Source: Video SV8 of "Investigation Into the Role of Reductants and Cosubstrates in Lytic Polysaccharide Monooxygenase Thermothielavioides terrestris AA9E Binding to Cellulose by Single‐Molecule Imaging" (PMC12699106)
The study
The authors use single-molecule TIRF microscopy to watch dye-labelled enzymes with purified, highly ordered algal (Cladophora) cellulose fibrils on glass, and test how reductants, cosubstrates and copper affect binding of the enzyme TtAA9E. No cells are filmed.

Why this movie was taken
It is a control for experiments with copper-depleted (apo) TtAA9E. After apo-TtAA9E was imaged in this field, Cy5-labelled Cel7A, a cellulase, was added as a probe for cellulose. Buffer: glucose oxidase/catalase oxygen scavenger, pH 5, with 10 mM EDTA. Single greyscale channel: Cy5 fluorescence (637 nm excitation) near the glass surface; the cellulose itself is not labelled. Stated field 31.8 × 31.8 µm; no scale bar. The methods give 1 s camera integration; the real interval between these 100 frames is not confirmed.

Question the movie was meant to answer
Is cellulose present in this field, where does the labelled Cel7A signal appear, and does it change over time?

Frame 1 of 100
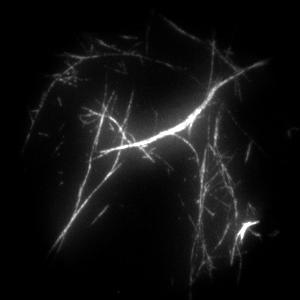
Cel7A is already bound along cellulose throughout this field, so the fibrils were there for apo-TtAA9E to meet. The system is a purified enzyme on its solid substrate. Cladophora cellulose consists of parallel glucan chains packed into crystalline microfibrils. In other work, Cel7A docks on these surfaces, often helped by a carbohydrate-binding module, threads a chain end into its tunnel-shaped active site and releases cellobiose as it advances. TtAA9E instead cuts chains oxidatively and needs copper, which EDTA withholds; Cel7A's hydrolysis needs no metal, so it should remain a competent probe.

Because the cellulose is unlabelled, Cy5 reports where the enzyme dwells; free Cel7A diffuses too fast to form sharp spots in a 1 s exposure. Cel7A traces single strands, crossings and a thick, curved bundle that frays into finer strands, while the glass between stays nearly dark, which argues for cellulose-selective binding. The bundle probably shines brightest because many fibrils offer more binding surface, though its core looks saturated and its halo is probably out-of-focus light. Thin fibrils look beaded, suggesting sparse or uneven occupancy. Binding began before this frame, and one image cannot separate stationary, moving or exchanging enzyme; the coming frames test whether the signal persists.

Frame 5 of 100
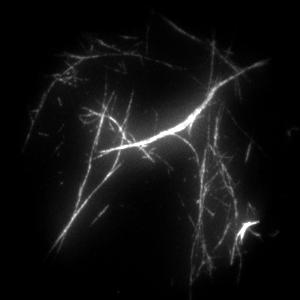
Cel7A holds its place on the cellulose over these frames: the thick bundle, its frayed branches and the thin strands all keep their enzyme coat, and the glass between them gains none. Binding therefore seems close to steady, either because molecules stay put or because arrivals roughly replace departures; at this density, single molecules cannot be followed to tell which. Some thin strands and isolated spots look slightly fainter, but the difference is too close to frame-to-frame flicker to call unbinding or Cy5 bleaching.

The fibrils neither shift nor visibly shorten, so they are probably well attached to the glass. That does not mean Cel7A is idle. In other work it advances only a few nanometres per second; if the frames are about a second apart, each run would cover tens of nanometres at most, well below optical resolution. Hydrolysis could be proceeding unseen.

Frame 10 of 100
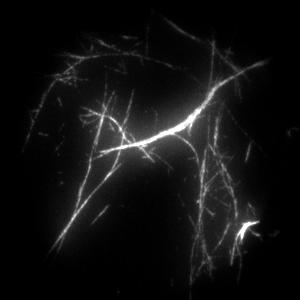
Cel7A still coats the same bundle, branches and thin strands, with no new fibril lighting up and none vanishing. Its Cy5 signal over the whole network is less than 1% below frame 1, too small a drop to see by eye and shared by the out-of-focus haze around the bundle. A small change in illumination or focus could produce it as easily as net departure of Cel7A or bleaching, so it should not be read as loss of enzyme.

The faint outer arc and its fine offshoots keep their signal too, and the breaks that come and go along them are mostly noise in single frames. The saturated core of the bundle cannot report small losses, so the thin strands are the more sensitive reporters here. Fibril ends and crossings stay in place, and the cellulose remains present and accessible to Cel7A.

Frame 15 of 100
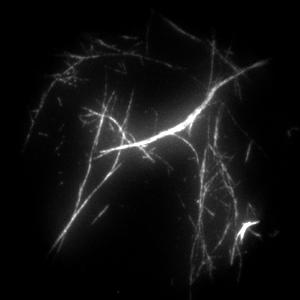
Cel7A remains on the same fibrils, and its total Cy5 signal is still within about 1% of frame 1. The edge of the saturated core narrows a little along the bundle's upper arm, but a shared change of under 1% in brightness is enough to move that edge, so it does not show Cel7A leaving the bundle. The fine cross-links among the lower strands hold their signal.

A possible local loss is beginning at the bundle's frayed end, where one bright point is about 4% below its earlier level while its neighbours are steady. Bleaching should dim evenly lit fibrils by a similar fraction, so a loss confined to one point would fit departures of Cel7A better, though later frames must show whether it lasts. Fibril outlines are unchanged, no fibril clears from one end, and nothing here shows cellulose being lost.

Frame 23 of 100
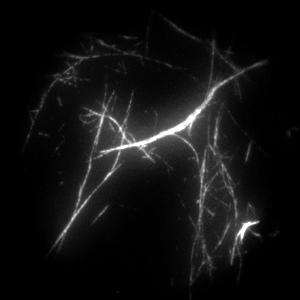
Cel7A stays distributed over the same cellulose, and the network as a whole is less than 1% below frame 1. Beneath that near-constant total, a few places change in opposite directions. A bright stretch of the outer arc where several strands meet has lost roughly a tenth of its local signal, while a short cross-piece beside the lower end of the curved branch has begun to gain.

Opposite changes at separate sites argue against one uniform cause such as lamp drift, focus or even bleaching. They more likely reflect Cel7A leaving some stretches and loading others, although a loosely attached fragment shifting nearer to the glass would also brighten. In other work on algal cellulose, most Cel7A molecules stay less than about 15 s and a minority are effectively immobilised (PMC6969433), so slow local exchange is plausible. The persistence of the overall pattern still means that most signal comes from enzyme that stays bound or is replaced at the same sites.

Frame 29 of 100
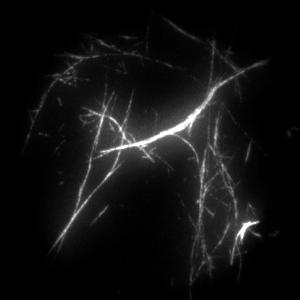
Cel7A's overall distribution on the cellulose did not visibly change over this interval, and total Cy5 signal is no longer falling. Small local changes continue: the short cross-piece beside the lower end of the curved branch keeps roughly a fifth more signal than it had at the start, while the junction on the outer arc is about a fifth lower than at the start. Gains at one site therefore accompany losses at another, which bleaching alone cannot produce. Net loading of the whole network looks finished, because the total stays flat.

The coat persists in 10 mM EDTA, which fits Cel7A's binding not depending on free metal: it grips glucan through its carbohydrate-binding module and the aromatic residues lining its tunnel, as known from structural work. That keeps it a sound cellulose probe under conditions meant to hold TtAA9E copper-free. Whether the bound molecules are cutting, stalled or exchanging remains unresolved.

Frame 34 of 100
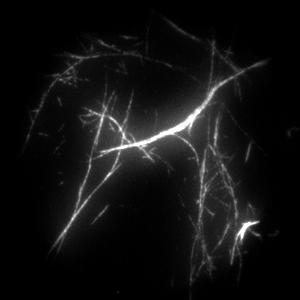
Cel7A's coat on the cellulose did not visibly change over this interval. The bundle, its branches, the paired strands and the compact cluster all stay labelled, and small differences on the faintest offshoots and isolated pieces are within flicker. Enzyme loss and Cy5 bleaching are therefore both slow on this timescale, or partly offset by new arrivals.

Some of the uneven labelling persists too: a bead on the flank of the long lower strand, near its cross-links, is in the same place as before. Sparse, rapidly exchanging enzyme landing at random should reshuffle such beads, so this one more likely marks a long-dwelling group of Cel7A or a spot offering more cellulose surface, such as a crossing or a short attached fragment. Unlabelled cellulose prevents telling these apart. Fibril ends also stay put, so any hydrolysis remains too small to resolve.

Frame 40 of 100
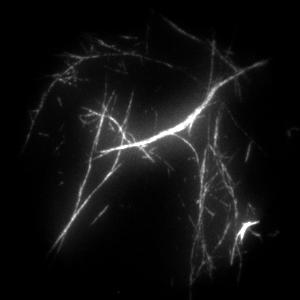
Cel7A stays bound along the same cellulose with no net gain or loss over the network, but two sparse pieces gain signal. The fine offshoot below the bundle brightens by roughly a third near its forked tip compared with a few frames earlier, and a fragment lying just outside the outer arc also rises. The simplest reading is that more Cel7A has bound there, which would mean labelled enzyme is still free to land; a loose end settling closer to the glass is the main alternative. Meanwhile the bundle's frayed end has lost about a tenth of its starting signal at one point, so arrivals and departures may roughly balance.

This steadiness strengthens the control: if apo-TtAA9E bound sparsely here, missing cellulose would not explain it. The limit is that Cel7A reports sites it can use itself. In other work, atomic force microscopy found Neurospora LPMOs on the same crystal surfaces that a Cel7A-type enzyme moves along (PMC5638905), so the surfaces may overlap strongly, but Cel7A also needs a chain end to thread for productive binding, and this signal cannot show how many sites suit TtAA9E.

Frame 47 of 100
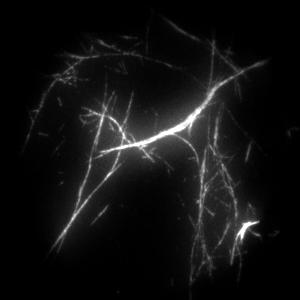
Cel7A's coat on the cellulose again shows no net change overall: the bundle, its curved branch, the paired strands and the compact cluster stay labelled, and the bead on the flank of the long lower strand is still in place, which supports a long-dwelling group or a local patch of extra binding surface. The fine offshoot below the bundle keeps the gain it made in the preceding frames and rises slightly further, so that brightening was no passing flicker; lasting arrival of Cel7A is its likeliest cause.

The faintest cellulose looks less even from frame to frame. A short strand just above the bundle shows sometimes as a continuous line and sometimes as one or two dots, but its summed signal is steady. Most of this is probably image noise at low signal, so the dots should not be counted as individual Cel7A molecules coming and going. No fibril end visibly retreats, so any hydrolysis remains unresolved.

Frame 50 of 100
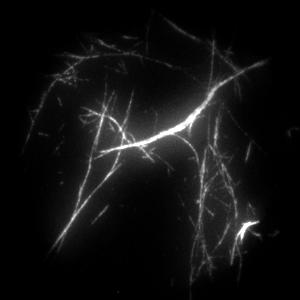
Cel7A's coat on the cellulose did not visibly change over these few frames. The bundle, its frayed end, the curved branch and the compact cluster keep their label. The faintest pieces still flicker, such as a short isolated fragment between the outer arc and the paired strands, but camera noise at such low signal is enough to turn a faint line into dots.

Stable outlines are also what a highly crystalline substrate would give even if Cel7A were cutting. Published thicknesses for algal cellulose vary with preparation, from fibrils about 3–6 nm high (PMC6969433) to nanocrystals about 18 nm high (PMC10646933), so one fibril may hold tens to many hundreds of glucan chains, and Cel7A peels them from the surface one at a time. Losing a few chains would leave the fibril in place with fresh surface for binding. Because Cy5 marks enzyme rather than cellulose, slight thinning would probably go unseen, so the steady pattern shows lasting binding, not absence of hydrolysis.

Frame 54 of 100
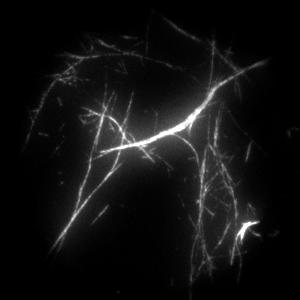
Cel7A's coat on the cellulose shows no resolved net change over these frames: the bundle, curved branch, paired strands and compact cluster stay labelled, and every fibril end stays put. Beside the short strand just above the bundle, nothing stands out as a new binding event; brief specks there are no larger than those that appear and fade at other times, as expected from noise on a bright haze.

Single arrivals are hard to resolve on this cellulose. A few Cy5 dyes landing on a strand already coated with many add little to its signal, and next to the bundle they must also rise above out-of-focus light. Turnover is therefore better judged from gains or losses that last many frames at one place than from a spot seen in two or three. The fragment just outside the outer arc, brighter than at the start, is such a case: it keeps its gain here, which fits added Cel7A better than flicker.

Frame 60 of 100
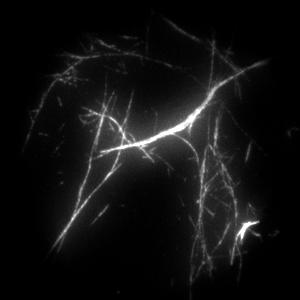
Cel7A's coat on the cellulose again shows no net change overall. The bundle, its frayed end, the curved branch, the paired strands and the compact cluster all stay labelled, and no fibril end retreats. The small triangular group of fragments inside the outer arc keeps its outline and its signal. The fragment just outside the arc continues to brighten and now carries roughly a third more signal than at the start, while one of the paired strands, just above where they join, has lost several percent. Local gain and loss side by side fit slow redistribution of bound Cel7A.

On the densely coated cellulose, crowding may add to the stillness. In other work, high-speed atomic force microscopy shows Cel7A molecules queuing behind stalled ones on crystalline cellulose, but single-molecule tracking finds that most bound Cel7A is static even without neighbours (PMC8390518). Either state would look the same here, and fluorescence at this density cannot distinguish them from slow movement or balanced exchange.

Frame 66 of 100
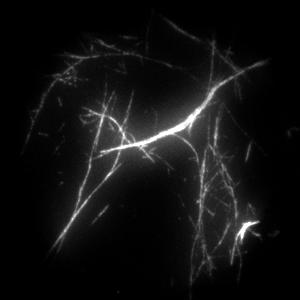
Cel7A begins to thin out on two sparse pieces while its coat elsewhere stays the same. The upper part of the short strand just above the bundle has lost roughly a tenth of its signal relative to the preceding frames, and a short fragment outside the outer arc drops by a similar fraction. Its neighbour, also just outside the arc, gains about a tenth over the same frames. Because these changes run in opposite directions within a few micrometres, a shift in illumination cannot explain them; departure of Cel7A or bleaching of its Cy5 would explain the losses, and new binding the gain.

The bundle, its frayed end, the curved branch, the paired strands and the compact cluster stay labelled, the triangular group inside the arc is unchanged, and no fibril end retreats. The fragments stay where they were, so this looks like enzyme lost from cellulose that remains, not digestion of the fragment; with only the enzyme labelled, that distinction is an inference.

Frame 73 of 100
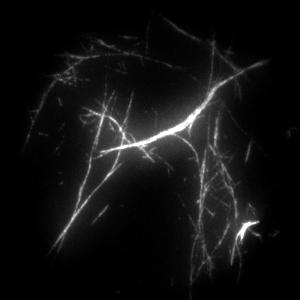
Cel7A's coat stays in place over most of the cellulose, and the loss on the short strand above the bundle has deepened: its upper part now carries about a quarter less signal than it did around frame 60 and does not recover, so this is a lasting decrease, not flicker. At the same time one bead on the outer arc is about a tenth brighter than it was just before. The whole network also brightens together by a little under 1%, haze included, which is probably a small change in illumination or focus and not sudden binding.

Where the enzyme persists is informative. Cel7A lies along the whole length of most fibrils instead of collecting only at their tips. In other work it acts processively from the reducing ends of chains, but it can also start within a chain, or attach through its binding module without threading one (PMC4180464). Some mixture of these probably produces the coat. Cy5 reports all of them alike, so lasting signal measures bound enzyme, not the fraction that is cutting.

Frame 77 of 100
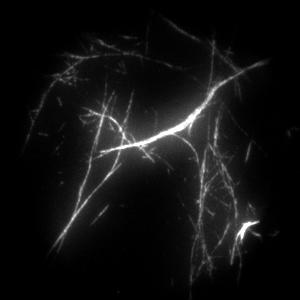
Cel7A has dropped on one stretch of the outer arc: a spot on its descending limb has lost about a quarter of its signal within a few frames and stays low, while neighbouring stretches of the arc hold theirs. Such a fairly quick, local loss probably reflects a cluster of Cel7A leaving, or several dyes bleaching, at a thinly coated site. Elsewhere the bundle, curved branch, paired strands, compact cluster and the triangular group inside the arc keep their coat, and no fibril end retreats.

The bundle also holds together. Its frayed end opens no wider and no new strand peels from its sides. In other work, LPMO treatment can nick and loosen cellulose fibres (PMC5223172); nothing of that kind is resolved here. This probably reflects the tight packing of Cladophora cellulose and the short observation, since Cel7A works mainly by removing single surface chains, too small a change to see by this label.

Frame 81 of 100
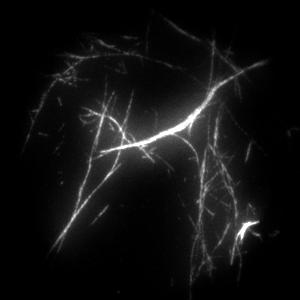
Cel7A's coat on the cellulose shows no new net change: the bundle, its frayed end, the curved branch, the paired strands and the compact cluster stay labelled, and no fibril end retreats. The outer arc's inner end keeps its signal, and the small loop at the tip of the curved branch stays within noise. The stretch of the arc's descending limb that dimmed a few frames ago stays dim, which makes it a lasting local loss.

No strand develops a lasting gap along its length, so nothing suggests that cellulose is being severed. Any apo-TtAA9E remaining here cannot be told apart in this view. If some does remain, the chemistry should leave it largely inactive: EDTA withholds copper, glucose oxidase consumes oxygen, and catalase removes the hydrogen peroxide it makes, limiting both cosubstrates. Cel7A needs none of these, because it hydrolyses glucan with water and acidic residues in its tunnel, so its binding can persist where LPMO chemistry should not.

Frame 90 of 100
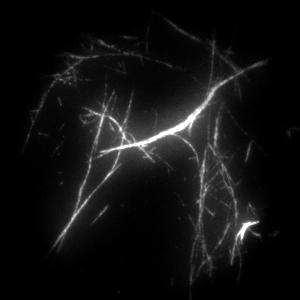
Cel7A's total signal on the cellulose is about equal to its level at frame 1, so the network shows no net loss of label. Local change goes on beneath that: a fine offshoot on the outer flank of the lower strands now carries roughly half as much again as at the start, while one of the paired strands has lost about 15% at a point just above where they join. No fibril end retreats, and the bundle, curved branch and compact cluster stay labelled.

How long the coat lasts bears on what maintains it. In a similar assay on algal cellulose, about 80–85% of Cel7A molecules stayed less than about 15 s and the rest were effectively immobilised, while Cy5 bleached over roughly 200 to 1,100 s (PMC6969433). If these frames are about a second apart and bleaching is similar, an unchanged total would need arrivals to replace much of what leaves or bleaches. If the interval is shorter or the enzyme is mostly immobilised and weakly illuminated, simple retention would suffice. No individual replacement is resolved, so the balance remains open.

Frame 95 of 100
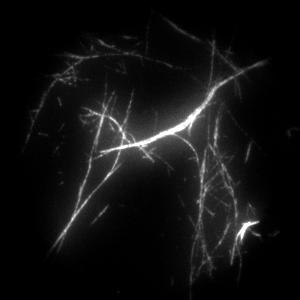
Cel7A's coat on the cellulose shows no net change: the bundle, its frayed end, the curved branch, the paired strands and the compact cluster stay labelled, the bead on the flank of the long lower strand keeps its place, and no fibril end retreats. The sites that gained or lost Cel7A earlier keep their new levels, including the fine offshoot below the bundle, still traced to its tip and brighter than at the start.

This cellulose met apo-TtAA9E before Cel7A was added, yet Cel7A covers thick and thin fibrils alike. The earlier exposure therefore did not make the surface broadly inaccessible to Cel7A, either because little TtAA9E remained or because any that did left enough sites open. Partial competition cannot be excluded, since this movie has no matching field that never saw TtAA9E.

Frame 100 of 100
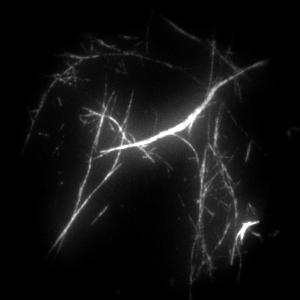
Cel7A ends the movie on the same cellulose where it began, with total signal within about 1% of its starting level. The bundle, its frayed end, the curved branch, the paired strands and the compact cluster stay labelled, the bead on the long lower strand keeps its place, and no fibril end retreats. What has changed is local: several thinly coated fragments and strand stretches end 20–45% brighter or dimmer than they began, in both directions.

Cellulose is therefore present, Cel7A marks it selectively over the glass, and the pattern is stable overall with slow redistribution at a few sites. Stable binding probably combines long-engaged or stalled molecules with exchange at the same sites, in unknown proportion; bleaching, if it occurs, must be slow or offset by arrivals. If apo-TtAA9E bound little here, missing cellulose was not the reason. The companion apo-TtAA9E movie SV6 probably shows this same bundle, with labelled spots about twice as dense along it as on glass but scattered widely over the glass too. Cellulose loss below the resolution limit remains possible, since only the enzyme is labelled.

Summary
Cel7A is a cellulase that, in other work, docks on crystalline cellulose, threads a chain end into its tunnel and advances a few nanometres per second, releasing cellobiose. Because only the enzyme carries Cy5, the movie maps bound Cel7A, not cellulose mass. At frame 1, Cel7A already coats a thick frayed bundle, a compact cluster and many thin strands, while the glass between stays nearly dark. Its total signal on the network stays within about 1% from start to end, with no net dimming. Beneath that, a few sites change lastingly and in opposite directions: the bundle's frayed end and a junction on the outer arc lose signal (mainly frames 10–45), a fine offshoot and a fragment outside the arc gain (about 30–65), the short strand above the bundle drops by about a quarter near frame 65, and a spot on the arc drops similarly near frame 74. No fibril end visibly retreats. Long-engaged, stalled and exchanging enzyme could all maintain this coat. Elapsed time is uncertain: about 100 s if frames are 1 s apart.

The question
The movie clearly answers that cellulose is present: frame 1 shows Cel7A on a fibril network, and frames 29, 50, 77 and 100 show the same network. Cel7A appears along thick and thin fibrils, with little signal on the glass. Fibril identity rests on shape and Cel7A's known specificity, since cellulose is unlabelled. Change over time is answered partly: the pattern and total are stable, with slow local gains and losses of roughly 20–45% at a few thinly coated sites. Saturation in the bundle and the unconfirmed interval prevent measuring binding turnover. Missing cellulose therefore cannot explain sparse apo-TtAA9E binding here. The companion apo movie SV6 probably shows the same bundle, slightly shifted: labelled spots are about twice as dense along it as on glass, but many lie on the glass.

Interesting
1. Cel7A keeps a bead at one site on the long lower strand (frames 1–100, about 5% dimmer at the end). It may mark stalled enzyme, a defect or a crossing. Persistence is fairly sure, cause unsure. Test: label the cellulose independently, image the site by atomic force microscopy, then wash out and re-add Cel7A to see whether the bead returns.

2. Cel7A signal rises at some sparse sites and falls at others while the total stays flat (frames 10–100). That the changes are real is fairly sure; arrivals and departures are the likely cause, but loose fragments shifting near the glass, or bleaching at the losing sites, could contribute. Faster flicker on faint fragments is mostly image noise. Test: exchange Cel7A carrying a second dye, and image immobilised Cy5 and a cellulose dye in the same field as bleaching and focus controls.

3. Cel7A coats fibril lengths rather than only tips (frames 1–100). It may use side defects or internal starts, or hold on by its binding module without threading. Distribution is fairly sure, mechanism unknown. Test: compare catalytically inactive Cel7A, the catalytic domain alone and cellulose with labelled reducing ends.

